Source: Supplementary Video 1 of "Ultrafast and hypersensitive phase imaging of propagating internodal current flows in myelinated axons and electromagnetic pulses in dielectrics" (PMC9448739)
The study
The authors build a very fast, phase-sensitive camera system (Diff-CUP: an interferometer plus a streak camera) and use it on single myelinated axons, about 12 µm wide, teased from the sciatic nerve of Xenopus laevis frogs and kept in Ringer's solution. Current is injected with 1-µs, 10-V pulses from microelectrodes near, but not touching, the axon.

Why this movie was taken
To set a reconstruction from a real axon beside a computer model. Top panel, "Experiment": a microscope (CCD) image of the axon in grey, overlaid with the reconstructed signal. Bottom panel, "Simulation": a double-cable axon model run in NEURON. Colour bar: grey levels are the axon, red is current (normalized intensity, not absolute phase), yellow is labelled "Centroid". The overlay is computed by correlation from repeated recordings (400 interferograms, with and without stimulus alternating), so it is not a raw film of one event. Frame rate 20 MHz (50-ns step); the printed clock runs from 0 to about 4814 ns. Scale bar 20 µm.

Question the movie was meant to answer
After the stimulus, where and when does the current signal appear along the axon, and how do experiment and simulation compare?

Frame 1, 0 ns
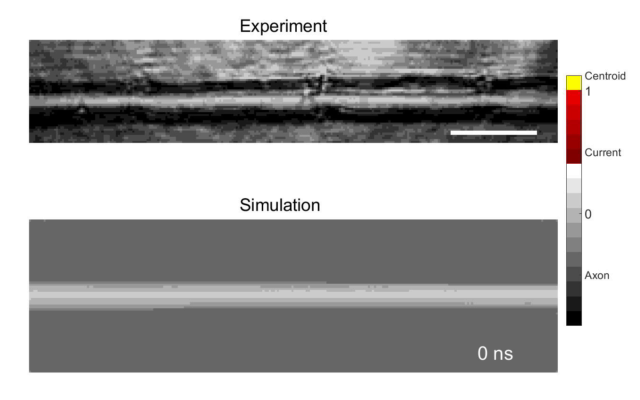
The system is a single myelinated axon from frog sciatic nerve: a core of axoplasm bounded by the axolemma and wrapped by Schwann-cell myelin, with a thin periaxonal space between. In such fibres, sodium channels clustered at nodes of Ranvier regenerate the impulse. Between nodes, current runs along the axoplasm while the low-capacitance, high-resistance myelin limits loss. The double-cable model adds a second conducting path, the periaxonal space.

The field spans only about 120 µm, far less than a typical internode of a large frog fibre (about a millimetre or more), so we are probably watching internodal current. Sodium channels take tens of microseconds or longer to gate, so this 4.8-µs window tests how injected charge spreads along the cable and at what speed, rather than a complete action potential.

At 0 ns neither the real nor the model axon carries any displayed current, consistent with a fibre at rest, although grey only means that the signal is below the display range. The real fibre runs unbroken across the field, its pale core flanked by dark margins where the myelin refracts light. The irregularity midway along could be a node, a Schmidt-Lanterman incisure or adhering tissue; this image cannot decide.

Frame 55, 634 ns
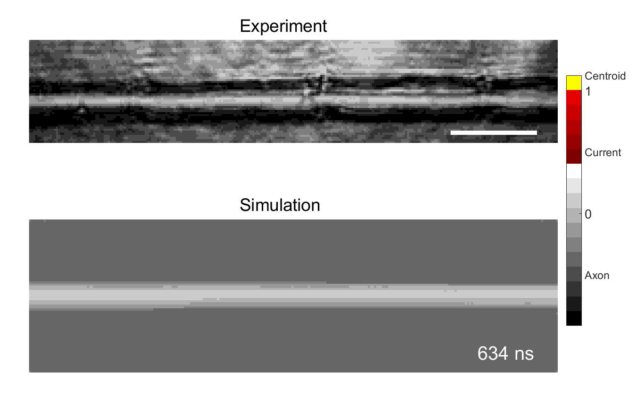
For the first 634 ns, neither axon carries current strong enough to reach the displayed current range, but both have begun to rise at the end opposite the scale bar. In the real fibre the core there starts to brighten at about 0.5 µs; by 634 ns it is up by about half a grey step over the first 10 µm or so, fading out by roughly 15-25 µm, while the rest of the fibre is unchanged. In the model the pale core broadens from the same end, along one flank by about 15 µm at 493 ns and 40 µm at 634 ns.

This is probably the sub-threshold foot of a current entering from that end. A delay is expected in a cable: charge from the electrode must flow along the axoplasm while also filling the capacitance of the axolemma and myelin, so distant segments respond late and weakly at first. The frames do not show when the pulse began relative to clock zero, so the wait cannot be read as a conduction delay. The rise is about one grey step or less in both, so its extent is only approximate.

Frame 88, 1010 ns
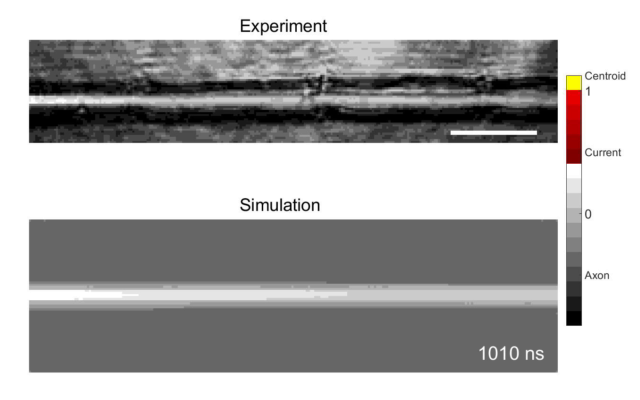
Current is now clearly entering both axons from the end opposite the scale bar. From 681 to 1010 ns, one intensity level in the model core advances from a few micrometres to about 73 µm into the field, and a second, higher level follows at that end from 963 ns. This gives very roughly 200 m/s for the leading edge, but it is the speed of a contour on a rising slope, not a measured conduction velocity.

The real fibre rises at the same time and does not lag: its first 5 µm climb from under one grey step above rest at 681 ns to more than three by 1010 ns, and a weaker rise now reaches about 40 µm, while its far half is unchanged. Step counts cannot be compared between panels because each is normalized separately. Neither axon has reached the displayed current range.

Sodium channels gate too slowly to drive this rise, so it is probably axial current along the axoplasm, charging successive stretches of axolemma and myelin.

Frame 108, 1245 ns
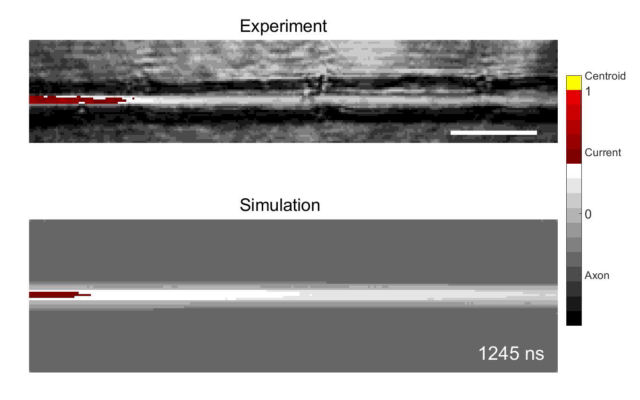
Current has now risen into the displayed current range in both axons, first at the end it enters from and then progressively inward. The real fibre crosses that threshold first, with a few points at 1057 ns and a patchy line in its core from 1104 ns, which reaches about 22 µm inward by 1198 ns and 24 µm by 1245 ns. The model follows at 1198 ns, reaching about 11-14 µm by 1245 ns. The real fibre's bright core beneath the overlay may bring its threshold crossing forward, and unevenness there would explain the patchy advance.

In the model, the lower levels keep moving at roughly 170-175 m/s, so the rising front roughly keeps its slope. These remain contour speeds. Axial current is probably still charging each stretch of axolemma and myelin before the next. The displayed current is only about 2 µm across in a 12-µm fibre, so its confinement to the core does not localise it to the axoplasm; a threshold on a bright midline could produce it.

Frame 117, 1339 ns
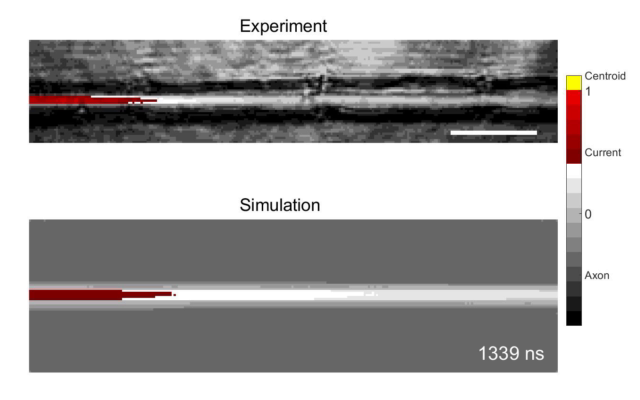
Current keeps rising and spreading inward in both axons, and the model has now caught up with the real fibre. In the real fibre the threshold crossing fills from patchy to nearly continuous, its tip moves from about 23 to 30 µm, and the entry end climbs to higher current levels. In the model the tip moves from about 14 to 32 µm and the full core width crosses over the first 21 µm or so, but only at the lowest level.

The real fibre therefore shows a stronger displayed signal at the entry end that falls off more steeply, with contour speeds of roughly 70 m/s against 175 m/s in the model. Separate normalization and the uneven image beneath the overlay could create part of the difference in strength and slope. Both speeds exceed the few tens of metres per second usually given for impulses in frog myelinated fibres, which average in the slow nodal steps. This fits passive axial current charging the internode, probably without sodium-channel gating.

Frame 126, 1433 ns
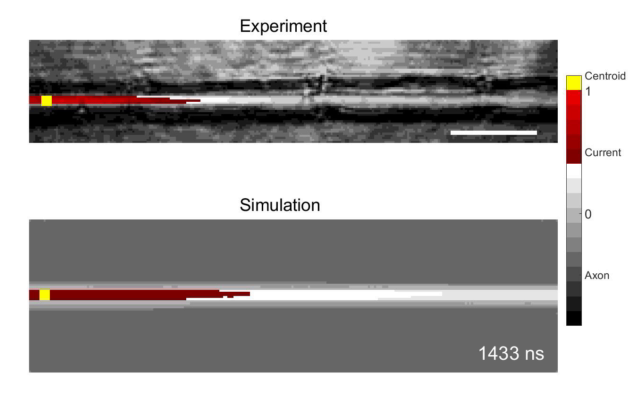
The axon keeps filling with current, and its signal has now gained a trackable centre near the end where it enters. The "Centroid" mark appears just inside that end, first in the real fibre at 1386 ns and then in the model at 1433 ns. By 1433 ns the two lie close together, about 4 and 3.5 µm inward. This is probably the centre of the travelling signal and not its front, since current already extends far beyond it. Its path is still too short to give a comparison of speeds.

Ahead of it, the threshold crossing advances from about 30 to 39 µm in the real fibre and from 32 to 51 µm in the model, or very roughly 85 and 170 m/s. The real signal thus remains stronger near entry on its own scale but falls off more steeply. Passive axial charging still fits both.

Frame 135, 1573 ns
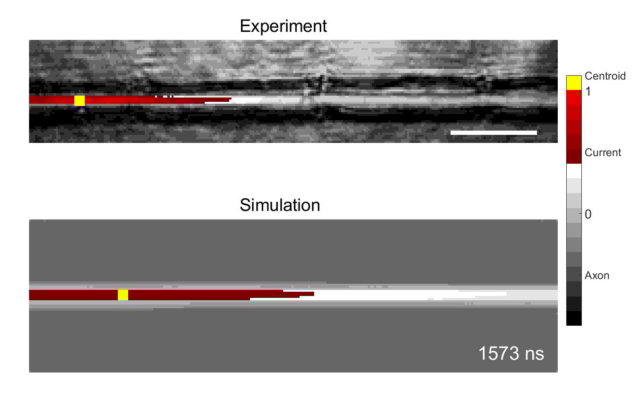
Current keeps charging successive stretches of both axons, and the tracked centre now moves far enough to compare them: in the real fibre it advances from about 4 to 11.6 µm inward, in the model from about 3.5 to 21.6 µm. The picture advances in every frame while the printed clock steps only every fourth, so equal frame steps give the safer speeds: roughly 70 m/s in the axon and 165-170 m/s in the model, a ratio of about 2.4.

The real fibre's threshold crossing moves from about 39 to 46 µm, keeping about 35 µm ahead of its centre, so the rising profile slides inward with little broadening. The entry end does not yet show a clear decline behind the mark.

The model's faster start probably reflects charge injected quickly at its stimulated end and spreading diffusively, which is fastest close to the source. The real centre shows no such early rush: it has moved at the same pace since it appeared. Passive internodal current still fits the model: this is far too brief for sodium-channel gating.

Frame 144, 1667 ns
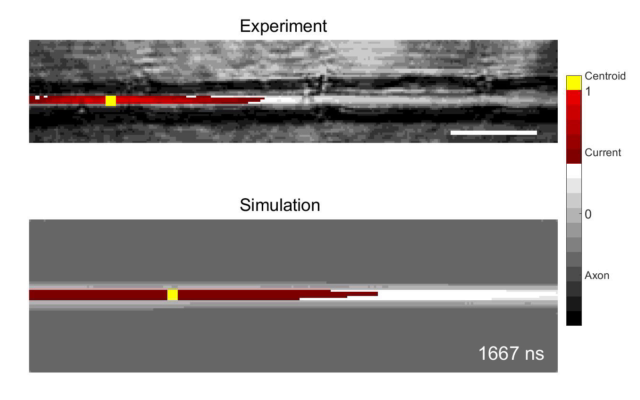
Current continues to charge further stretches of both axons, and the model is now slowing while the real fibre keeps its pace. The real centre moves from about 12 to 19 µm inward, again near 70 m/s, and the model's from about 22 to 33 µm, or roughly 110 m/s, down from about 165. The model therefore still leads by a growing distance but a shrinking speed advantage, as expected of charge spreading diffusively away from its source.

In the real fibre, the threshold crossing advances from 46 to 55 µm, still about 36 µm ahead of its centre, so the profile keeps its shape. The crossing remains short of the midway irregularity, whose effect on current is still untested.

Near the entry end, a few points on the real fibre's edge drop back below threshold and persist. This may be the first decline behind the centre, as expected if charge passes onward or the stimulus ends, but it is marginal, and the model shows no matching fall.

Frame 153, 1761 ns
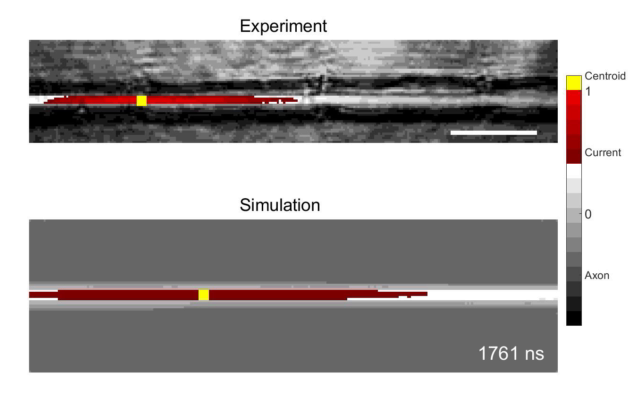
The real axon's current now looks like a passing pulse, because the stretch where it entered is falling while stretches ahead still rise. The entry end drops below threshold across its whole width, leaving a trailing edge about 3 µm inward, which confirms the marginal decline noted before. The model now follows: the flanks of its core fall below threshold over the first 7 µm, though its midline stays above.

At the entry end the real signal stayed above threshold for about 0.65 µs, so it may reflect the 1-µs stimulus ending and charge redistributing along the internode; sodium channels could not open and close this quickly.

Both centres advance about 7 µm, to roughly 26 and 40 µm. The real axon holds about 70 m/s, while the model has slowed further, to roughly 80 m/s from about 165 when its mark appeared. The early lead of the model was therefore real faster spread that is now running down.

The real front, at about 62 µm, still leads its centre by 36 µm. It turns patchy just short of the midway irregularity, where the underlying image is dimmer.

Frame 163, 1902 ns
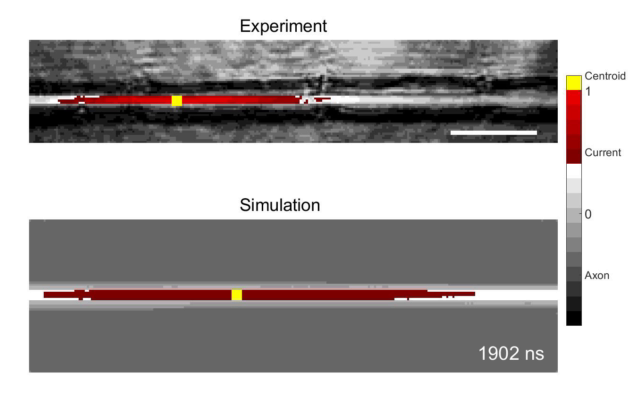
Both axons now carry a pulse with a leading and a trailing edge, as the entry end discharges while current moves deeper into the field. The model's midline at entry falls below threshold, completing the clearing first seen in the real fibre. Both trailing tips now lie about 3-7 µm inward. This fits the stimulus ending and charge redistributing passively.

Both centres advance about 8 µm, to roughly 34 and 48 µm. At about 70 m/s each, the decelerating model is now passing through the real axon's steady speed. The model's above-threshold stretch stays longer, about 100 against 62 µm.

In the real fibre, the continuous front holds near 63 µm, just short of the midway irregularity, before patchy signal appears within and just beyond it, to about 69 µm. Current evidently is not blocked there. The resting image at the irregularity is about one grey step dimmer than on either side, and the rise above that resting level is on schedule, so the gaps probably come from the image under the threshold and not from local membrane or myelin. They cannot identify a node.

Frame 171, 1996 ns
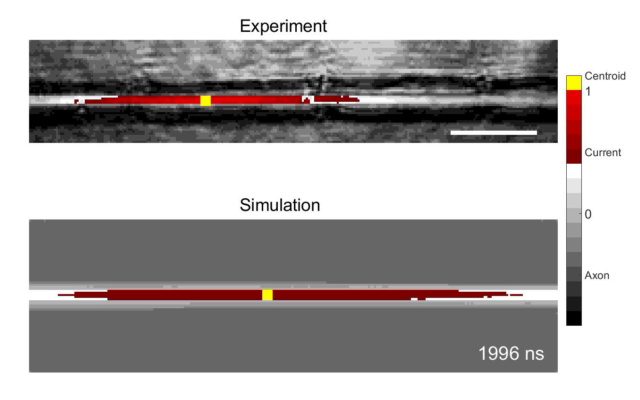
The pulse of current moves on as a unit in the real fibre, and the midway irregularity does not detectably hold it up. Signal beyond that site has grown from a few patches into a nearly continuous stretch reaching about 76 µm, still about 36 µm ahead of the centre. Only a narrow gap persists at the irregularity, with above-threshold current on both sides. This favours a local image effect over a barrier, though a node with little passive effect on this timescale is not excluded.

Both centres advance about 7 µm, to roughly 41 and 55 µm. The real one keeps to 70 m/s; the model's, averaged over its jumps of about 4 µm, has fallen to about 60 m/s and is now the slower of the two, though still ahead.

Behind, the real fibre's continuous signal now starts about 13 µm inward and its strongest levels lie around the centre, so the mark behaves like a crest. The model's front moves about 11 µm but its trailing tip only 3 µm, so its above-threshold stretch is still lengthening, probably because its pulse is broadening. Passive charging ahead and discharge behind fit the model well.

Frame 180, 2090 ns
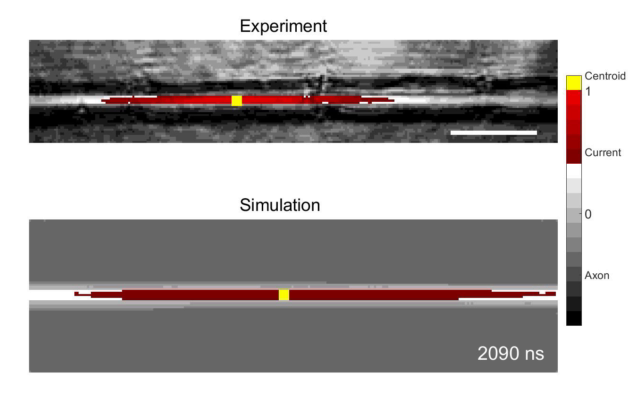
The pulse of current now runs unbroken across the midway irregularity in the real axon. The gap there fills to leave only a few sub-threshold points on one edge, and the front moves on from about 76 to 85 µm. This strengthens the view that the gap reflected the dimmer underlying image and not a barrier, though continuity alone still cannot exclude a node.

The real fibre's centre advances about 7 µm, to roughly 48 µm, still near 70 m/s and about 36 µm behind its front. The model's centre stands at about 59 µm; it moves in jumps of about 4 µm and only one fell in this interval, but averaged over neighbouring jumps it runs at about 60 m/s, a little below the real axon. The model's front has just reached the far end of the field.

Both trailing edges advance about 4-6 µm as the axon behind discharges. The real above-threshold stretch lengthens slightly, which need not mean broadening, because where the threshold is crossed also depends on how bright the fibre is underneath.

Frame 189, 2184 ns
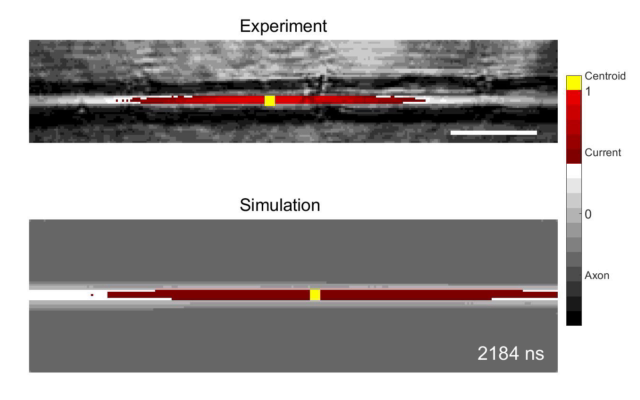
Current continues along the real axon as a compact pulse, its front and rear now moving almost together. The front advances from about 85 to 91 µm as new stretches charge, while the rear moves up from about 17 to 21-23 µm as the axon behind discharges, first breaking into isolated points. The above-threshold stretch therefore stays near 68 µm. The last sub-threshold points at the midway irregularity have filled in, with the front well past it and no sign of delay.

The real centre advances about 7.5 µm, to roughly 56 µm, at the same 70 m/s. The model's centre, at 66 µm, continues to slow, to about 50-55 m/s averaged over its jumps, so its lead is shrinking.

The model's front has now left the field, so its length can no longer be compared, but its midline rear also clears, from about 10 to 15-18 µm. Passive internodal charging and discharge still fit the model.

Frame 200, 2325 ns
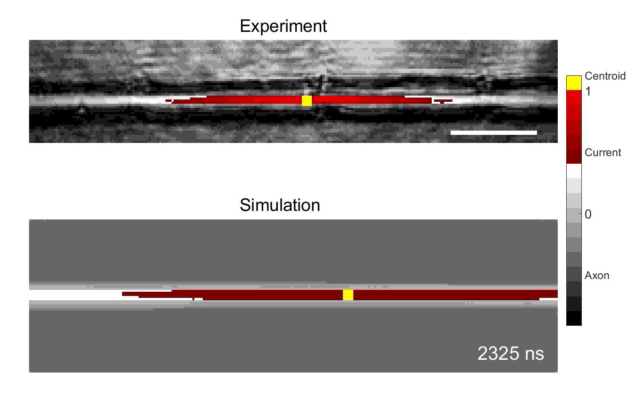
The centre of the real axon's pulse has now reached the midway irregularity, with no hesitation as it arrives. It moves from about 56 to 64 µm at the same 70 m/s it has kept since it appeared. The model's centre moves from about 66 to 73.5 µm; averaged over its jumps it has slowed to about 50 m/s, so the real pulse is now clearly the faster one and is closing the gap.

Behind, the real rear advances about 9 µm as charge drains, whereas the continuous front gains only 1-2 µm, with a detached patch reaching about 97 µm. The front's lead over the centre therefore falls below its former 36 µm. The stretch where the front stalls is dimmer at rest than the stretch just behind it, so the pause probably reflects where the threshold is crossed and not current being lost across the myelin; the centre does not slow. The model's rear clears too, by only 3-4 µm, consistent with its broader profile and continuing passive discharge.

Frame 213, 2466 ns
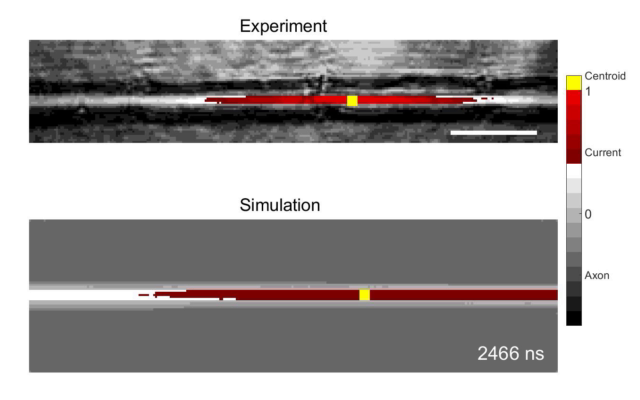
The real axon's pulse carries its centre straight through the midway irregularity, with no pause, so that site does not obstruct the displayed current. The centre moves steadily from about 64 to 75 µm, near 70 m/s. The front and rear advance by similar amounts (roughly 93 to 104 µm and 32 to 41 µm), keeping the above-threshold stretch near 62 µm. It did not shrink further, and the crest is as strong at the irregularity as on either side once the dimmer resting image there is allowed for, so there is no sign of loss across the myelin.

The model's centre moves on to about 78 µm, roughly 45 m/s averaged over its jumps, as it continues to slow. Its far end now crosses threshold across the full core, while its rear is clearing. Diffusive spread explains the slowing: the farther charge lies from its source, the shallower the gradient that drives it on. Passive charging ahead and discharge behind therefore fit the model; the real pulse shows no such slowing.

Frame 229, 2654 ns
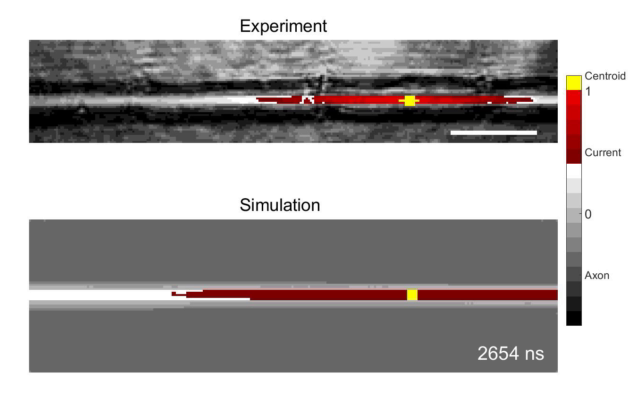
The real axon's pulse keeps its shape as it leaves the midway irregularity behind, with charge draining from the rear about as fast as it fills the stretch ahead. Its centre moves from about 75 to 88 µm, again near 70 m/s, while the front advances about 12 µm to 116 µm and the rear about 12 µm to 53 µm.

As the rear approaches, current at the irregularity falls below threshold before its neighbours on either side. The site was among the last to fill and is now early to empty, but its crest came on time and rose as far above rest as its neighbours did. That pattern is what a dimmer underlying image under a fixed threshold would give; neither a barrier nor a locally weaker current is needed. A node remains possible, because this signal does not reveal one.

Signal beside the centre now reaches the top of the range, where the underlying image is also bright, so no loss across the myelin is evident.

The model's centre, at about 88 µm, has slowed to roughly 43 m/s averaged over its jumps, so the two centres are now almost level.

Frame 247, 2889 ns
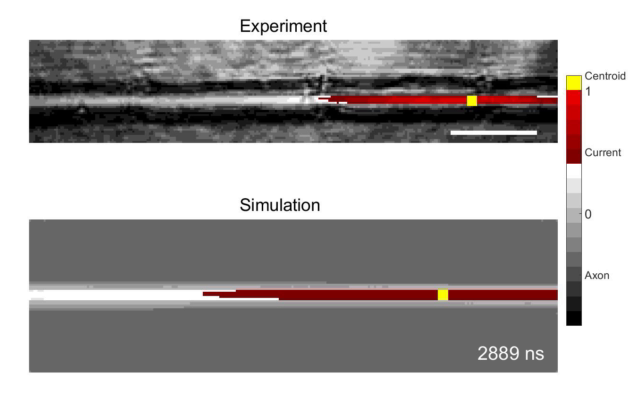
The current pulse in the real axon has overtaken the model's, and its front has left the field. The real centre moves from about 88 to 102 µm at an unchanged 70 m/s, passing the model's by 2701 ns. The model's centre advances only about 7 µm, to 96 µm, just under 40 m/s. Its rear gains just 7 µm too, so its slowing is part of a general spreading. The authors attribute it to attenuation of the potential difference across the membranes.

The real rear moves about 14 µm, matching its centre. The last isolated points at the midway irregularity drop out by 2842 ns, so the fibre behind has discharged below threshold without visible retention there.

The two panels now behave differently in kind. A simple resistive-capacitive cable slows and broadens a pulse and leaves a slow tail, as the model does; the real signal rises and falls symmetrically over about 0.8 µs (full width at half height) at each point it has passed, without slowing. Sodium gating is too slow to explain that. The 1-µs stimulus or, perhaps more simply, the correlation-based reconstruction may be imposing a fixed pulse shape.

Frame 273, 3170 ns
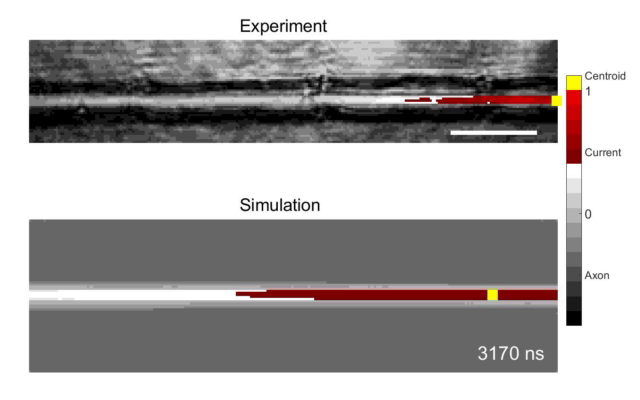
The real axon carries the centre of its current pulse out of the field while the stretch behind discharges. The centre advances from about 102 to 121 µm at 69 m/s, the same speed it has held since it appeared, with departures from a straight line of only about 0.2 µm. The rear moves about 20 µm and breaks into patches, so it keeps pace, and nearer the entry end the core has returned to its resting grey with no retained current.

Such exact uniformity, through dim and bright stretches and across the midway irregularity alike, is more regular than a biological cable is likely to be. The overlay probably conveys the arrival time and speed of the current better than its true local shape or strength.

The model's centre moves only about 12 µm, to 107 µm (just under 40 m/s), and its rear about 8 µm. That is slower, broadening spread, as expected of a resistive-capacitive cable.

All visible real signal now lies behind the mark, so the mark is the crest of the tracked pulse and not the centroid of the visible stretch.

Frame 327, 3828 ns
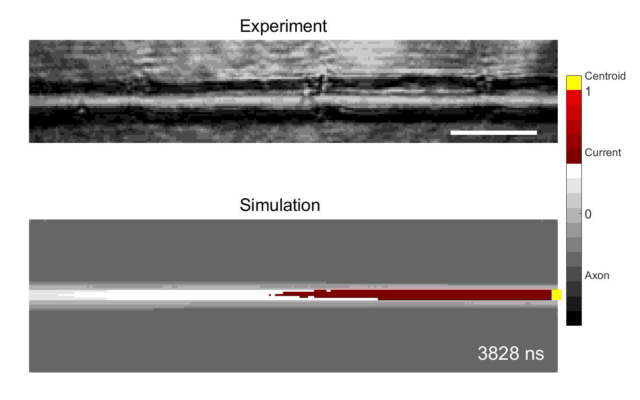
The real axon has finished its response in this field: the current leaves, and the stretch behind discharges toward its resting grey. The rear sweeps from about 87 to 108 µm by 3405 ns (roughly 70-90 m/s, depending on whether broken patches are counted), breaks into isolated points by 3499 ns and is gone by 3546 ns. The far core then dims over about the next 0.3 µs and is almost at rest by 3828 ns, with no visible retained or returning current. This is probably passive charge redistribution; any later nodal spike would fall outside this window.

The model still carries above-threshold current over its far half. Its centre reaches the field edge by 3546 ns, near 35 m/s, then its mark sits pinned there, which is not a real stop. Its midline rear advances only about 9 µm.

In the model, current stays above threshold for about 0.7 µs at entry but about 2 µs near 55 µm, so its pulse broadens as it travels. In the real axon these times are roughly 0.6-1.0 µs, and vary with the brightness of the fibre underneath; above its resting image the signal lasts the same 0.8 µs everywhere. The difference is clear, but its cause is not.

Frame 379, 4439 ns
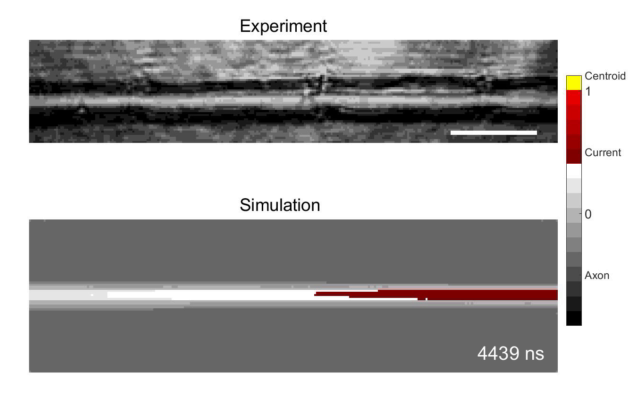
The real fibre stays at rest while the model is still slowly discharging. After the last trace of dimming at its far end, the axon shows no detectable returning current to 4439 ns, so there is no sign of a reflection from farther along the fibre or of a late regenerated signal in this window.

In the model, current still covers the far half, all at the lowest displayed level. Its midline rear moves only from about 57 to 66 µm and the fully filled core retreats by a similar amount, close to 15 m/s. The real rear swept past at about the pace of its centre, 70 m/s. This slow, shallow tail is typical of charge spreading diffusively along a resistive-capacitive cable and leaking off through axolemma and myelin. The model's membrane capacitance and axial resistance set how long it lasts, but its length cannot be used to say those values are wrong for the real fibre, because the real overlay shows the same symmetric pulse everywhere and normalization may differ between panels.

The model's centre mark disappears by 4157 ns while current remains, so it marks the tracked centre leaving the field, not the current ending.

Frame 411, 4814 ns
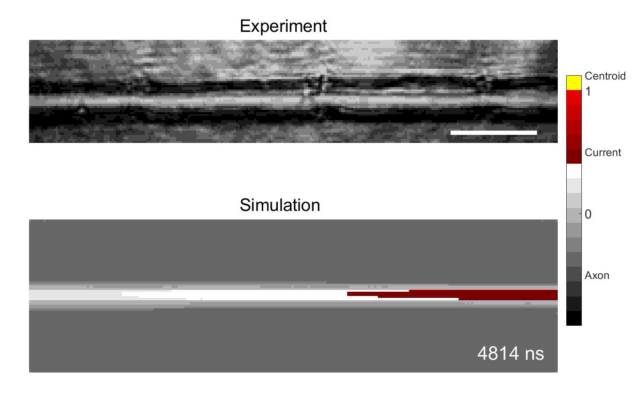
The model axon is still draining its last current as the movie ends, while the real fibre stays at rest with no returning or regenerated signal. In the model, the midline rear moves from about 66 to 74 µm inward and the fully filled core retreats from about 90 to 100 µm, roughly 20-25 m/s. They move in jumps of a few micrometres, so this is not a real quickening from the earlier 15 m/s. Nearer the entry end, a lower level also recedes by only a few micrometres, as expected if charge is relaxing diffusively and not travelling as a pulse.

Near 74 µm, current stays above threshold for roughly 3 µs in the model but about 1 µs in the real axon. The panels therefore agree on direction and roughly on onset but differ in duration and in how speed changes with distance. The model behaves as a passive cable should. What kept the displayed real pulse compact, symmetric and steady at about 69 m/s remains open: the fibre's own cable properties, the shape of the stimulus, or the reconstruction itself. Any nodal sodium-channel response would come later.

